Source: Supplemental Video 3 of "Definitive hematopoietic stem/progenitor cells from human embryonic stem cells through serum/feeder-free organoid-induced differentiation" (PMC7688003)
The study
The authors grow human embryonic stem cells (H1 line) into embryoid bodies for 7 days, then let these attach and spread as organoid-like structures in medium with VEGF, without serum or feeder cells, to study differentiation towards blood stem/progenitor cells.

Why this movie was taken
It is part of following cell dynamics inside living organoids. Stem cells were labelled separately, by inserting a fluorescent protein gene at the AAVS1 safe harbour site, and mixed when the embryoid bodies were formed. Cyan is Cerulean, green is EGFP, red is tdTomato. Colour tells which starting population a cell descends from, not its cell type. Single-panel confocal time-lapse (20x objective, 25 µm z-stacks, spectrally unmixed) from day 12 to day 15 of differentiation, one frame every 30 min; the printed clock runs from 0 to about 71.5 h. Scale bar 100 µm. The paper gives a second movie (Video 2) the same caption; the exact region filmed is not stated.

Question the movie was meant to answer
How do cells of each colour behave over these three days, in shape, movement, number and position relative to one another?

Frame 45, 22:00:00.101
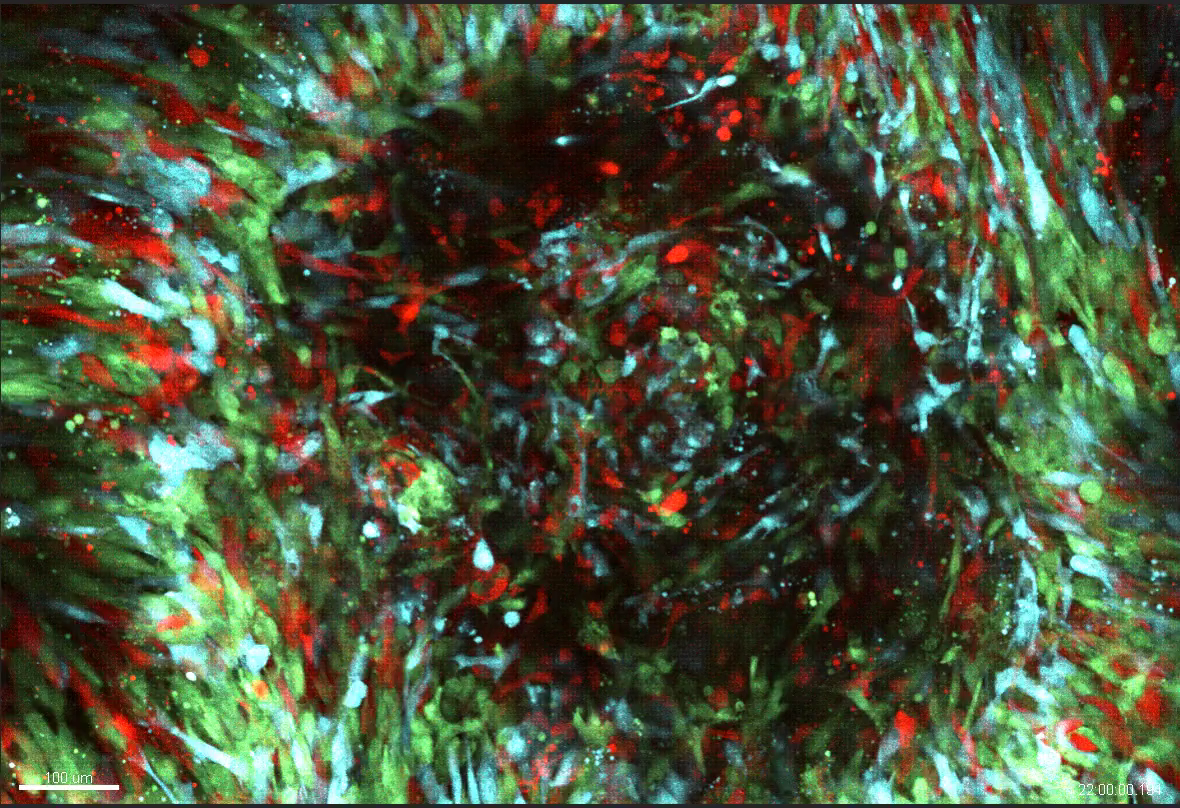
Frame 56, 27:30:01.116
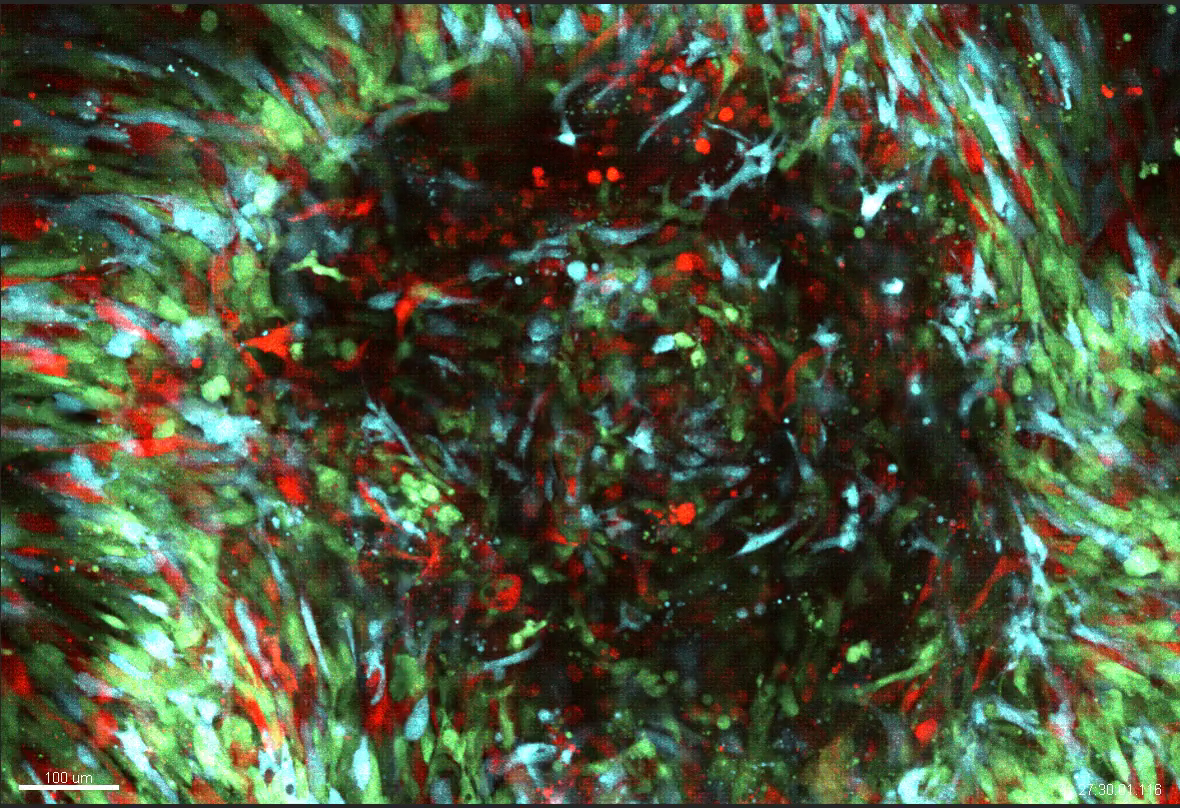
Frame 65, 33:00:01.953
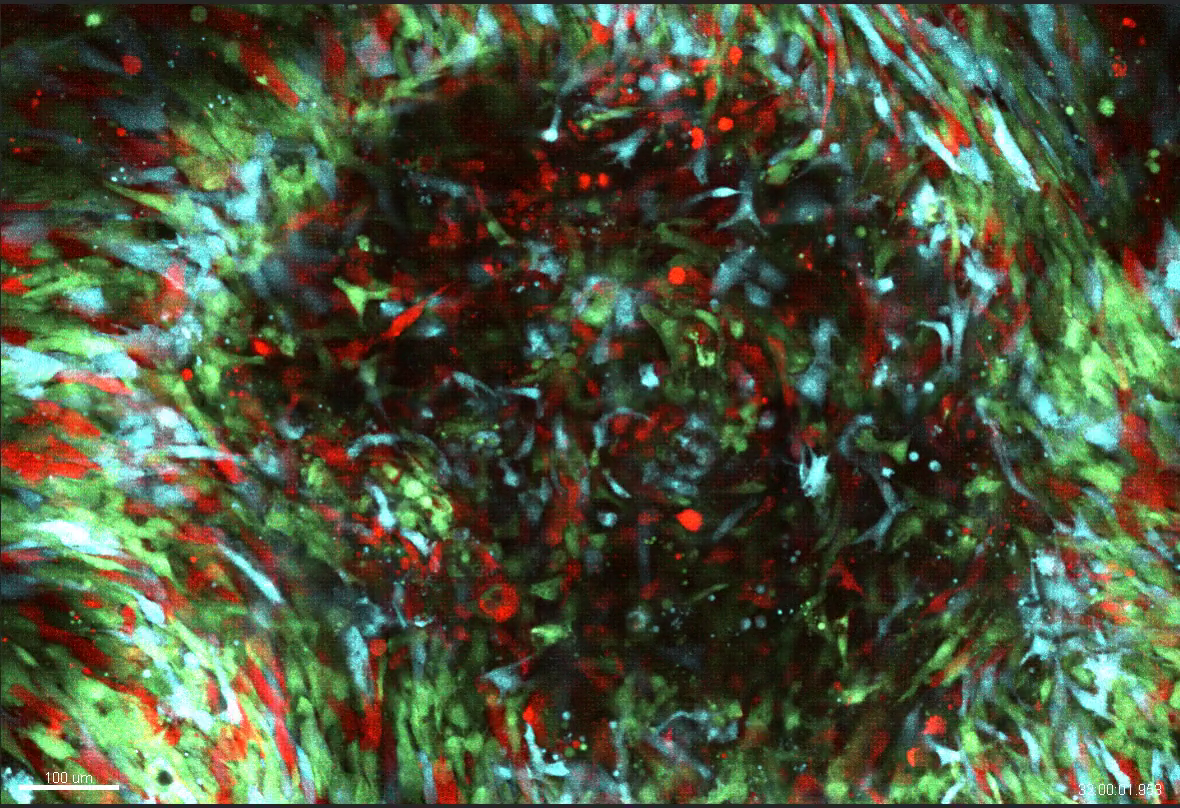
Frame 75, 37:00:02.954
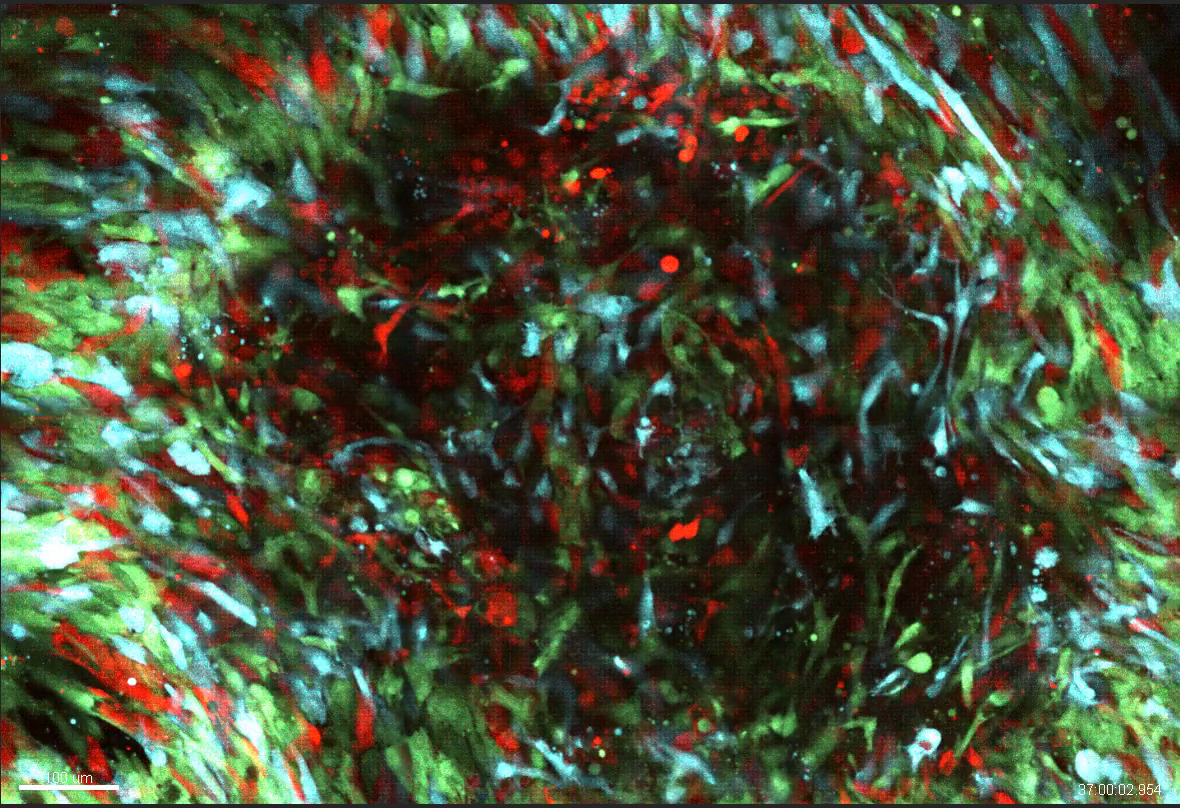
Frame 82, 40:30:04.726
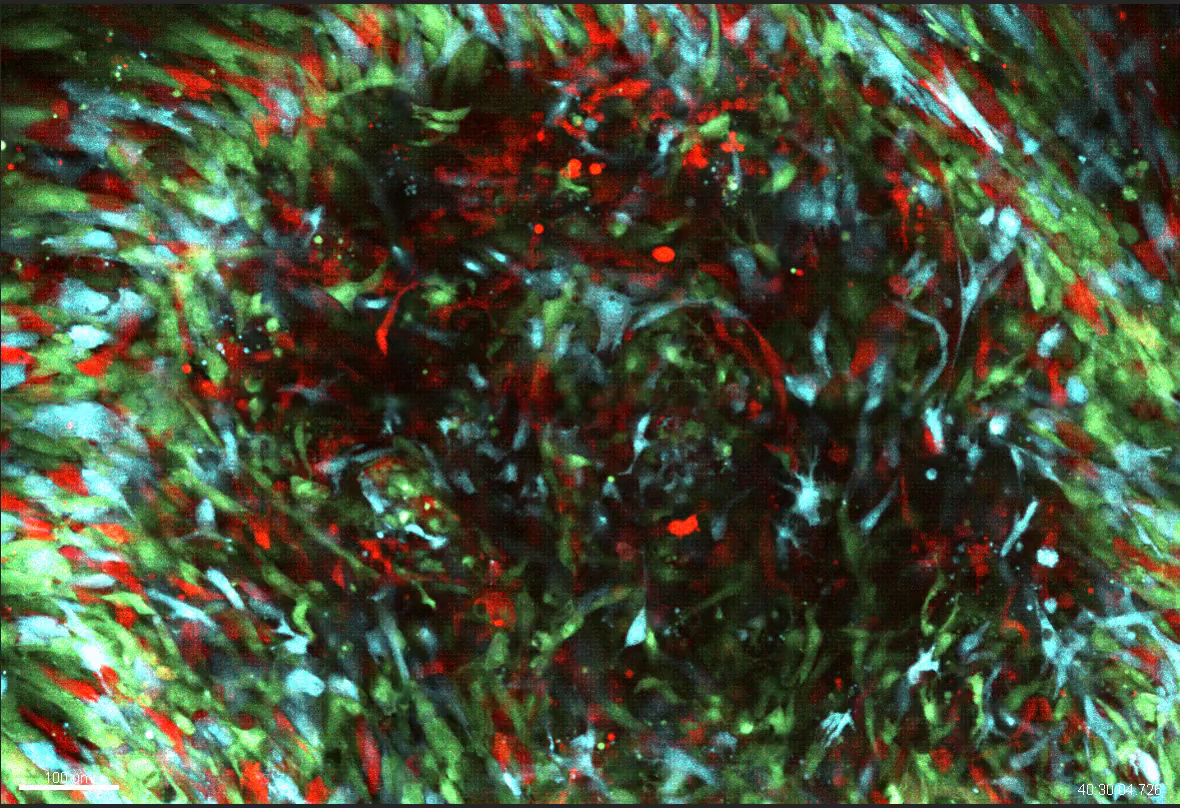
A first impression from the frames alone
A packed, persistent field of small round tdTomato bodies forms and resembles a cobblestone area or early blood cluster. Frames show scattered round tdTomato bodies at the far end around 20-22 h. By about 42-48 h these are a close-packed group of similar round bodies, and the field is still there, broader and dimmer, at 71.5 h. EGFP and Cerulean cells around it stay mostly spindle-shaped or branched. Apoptotic debris elsewhere in this movie usually fades within hours, so a field lasting more than a day is unusual. Established: blood progenitors growing within or beneath stroma can appear as packed round cells, and VEGF mesoderm cultures can make blood. Inference: this could be a clonal haemogenic or progenitor cluster. Epithelial-like cells, recruited cells or slowly cleared dead cells remain possible, because the label reports ancestry only.

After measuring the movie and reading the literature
One-colour round cell cluster matches published blood progenitors
In one organoid, a patch of small, mostly red-labelled rounded cells builds up at the edge of the centre over about two days and stays; the source paper already describes such one-colour clusters as likely blood progenitors.

Identity and clonality of this field cannot be tested from the film: it has no blood or death marker, and 30-min frames did not allow lineages to be followed. What follows separates what is seen from what is inferred.

Seen, in one organoid: at the upper border of the centre, small tdTomato bodies accumulate mainly between about 30 and 48 h and remain to 71.5 h. Their median size is 11-12 um, smaller than tdTomato objects elsewhere. tdTomato area in the field roughly doubles, from about 0.10 to 0.22-0.24, while it falls across the whole image; none of 460 same-sized boxes away from the field gains as much. tdTomato is the commonest label among compact round bodies in the field in 19 of 19 sampled frames, and local tdTomato purity exceeds shuffled labels in 17 of 17 frames from 41 on.

Some measurements pull the other way. The strict round-body count stays at 8-13 until about frame 94, then reaches 16-20 in most frames, dipping to 9 at frame 107 and 13 at the end. Axis ratio does not prove roundness. Cerulean and EGFP also cluster weakly, in 9 and 5 of 17 frames, so part of the purity is ordinary patchiness. Rounded tdTomato bodies were already scattered along the far rim at frames 1-5, and the field does not clearly dim.

Inferred: these are probably blood progenitors. The support comes from sister organoids, where spherical cells in sacs are mostly CD34/CD43 positive. Dead cells, a non-blood colony and a focus effect are less likely but not excluded. One likely division was seen (frames 46-48); one event does not establish that the field grew by division. Foci about 220 um apart make a single founder within the film less likely than several, although a shared ancestor before day 12 is possible. 'Cobblestone area' cannot be judged here.

In three day-15 volumes, one-colour round groups are visible by eye, in several colours; growth over time was not repeated in any independent movie. Video 2 is the same specimen.

The source paper already reports this: it cites this video for single-colour spherical clusters at the centre's border, and Fig. 5 is titled with the claim. What I add is a time course, two controls and a caution about founder number, for one field. It scores low as a finding.

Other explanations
1. Dead or dying cells: about 8%. Against: stable 11-12 um size, growing tdTomato area, maintained brightness. Small debris grains look different. Needed test, a death stain, cannot be run.
2. Several tdTomato founders, or round cells gathering from the rim (compatible with blood identity): about 55% as origin. For: scattered tdTomato bodies at frames 1-5, foci near (700,80-140) and (490,175) in frames 41-76. Against: strong single-colour purity, which would require tdTomato cells to be locally enriched. Needed test, tracking or barcodes, cannot be run here.
3. Compact non-blood or epithelial-like colony: about 12%. For: packed bodies in frames 107-124; elongated axis ratios. Against: loose, rearranging separate bodies.
4. Optical or focus effect: about 10% as a contribution. For: the dark upper cavity fills with all colours between frames 37 and 73, and no z data are available. Against: afterwards only tdTomato keeps rising, no distant box matches it, and Video 2 shows the field in another rendering. Spectral cross-talk is unlikely: tdTomato emission is well separated.

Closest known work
Nearest: PMC7688003 (the source, opened): same cells, same movie, same reading. Left as new: only a time course, a box control, a shuffle test and a caution on founder number, for one field.
PMC7180291 (opened at passages): same group; serum-free ES/iPS-sacs from H1 and iPSCs with haematopoietic-like spherical cells including CD34+CD45+ progenitors; no colour-lineage or live imaging in the passages read.
PMC8164610 (opened at passages): review; live imaging of blood cells emerging from haemogenic endothelium in mouse aorta; no colour-mixed human organoids in the passages read.
PMC6006556 (abstract only): red-green-blue marking shows clonal imbalance in undifferentiated iPS cells; relevant only to one colour dominating without special fate.

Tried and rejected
Repeated or spliced frames: none. General tdTomato brightening: rejected. Fixed box catching ordinary regional change: rejected, 0 of 460 distant boxes match. Dimming of the field: not found. Chance colour mixing: disfavoured in 17 of 17 frames, but not cleanly, because Cerulean (9 of 17) and EGFP (5 of 17) also cluster weakly and the shuffle ignores spatial correlation. Axis ratio as proof of roundness: failed. The first detection run returned nothing and was not used. Five literature searches gave no colour-mixed human organoid study other than the source.

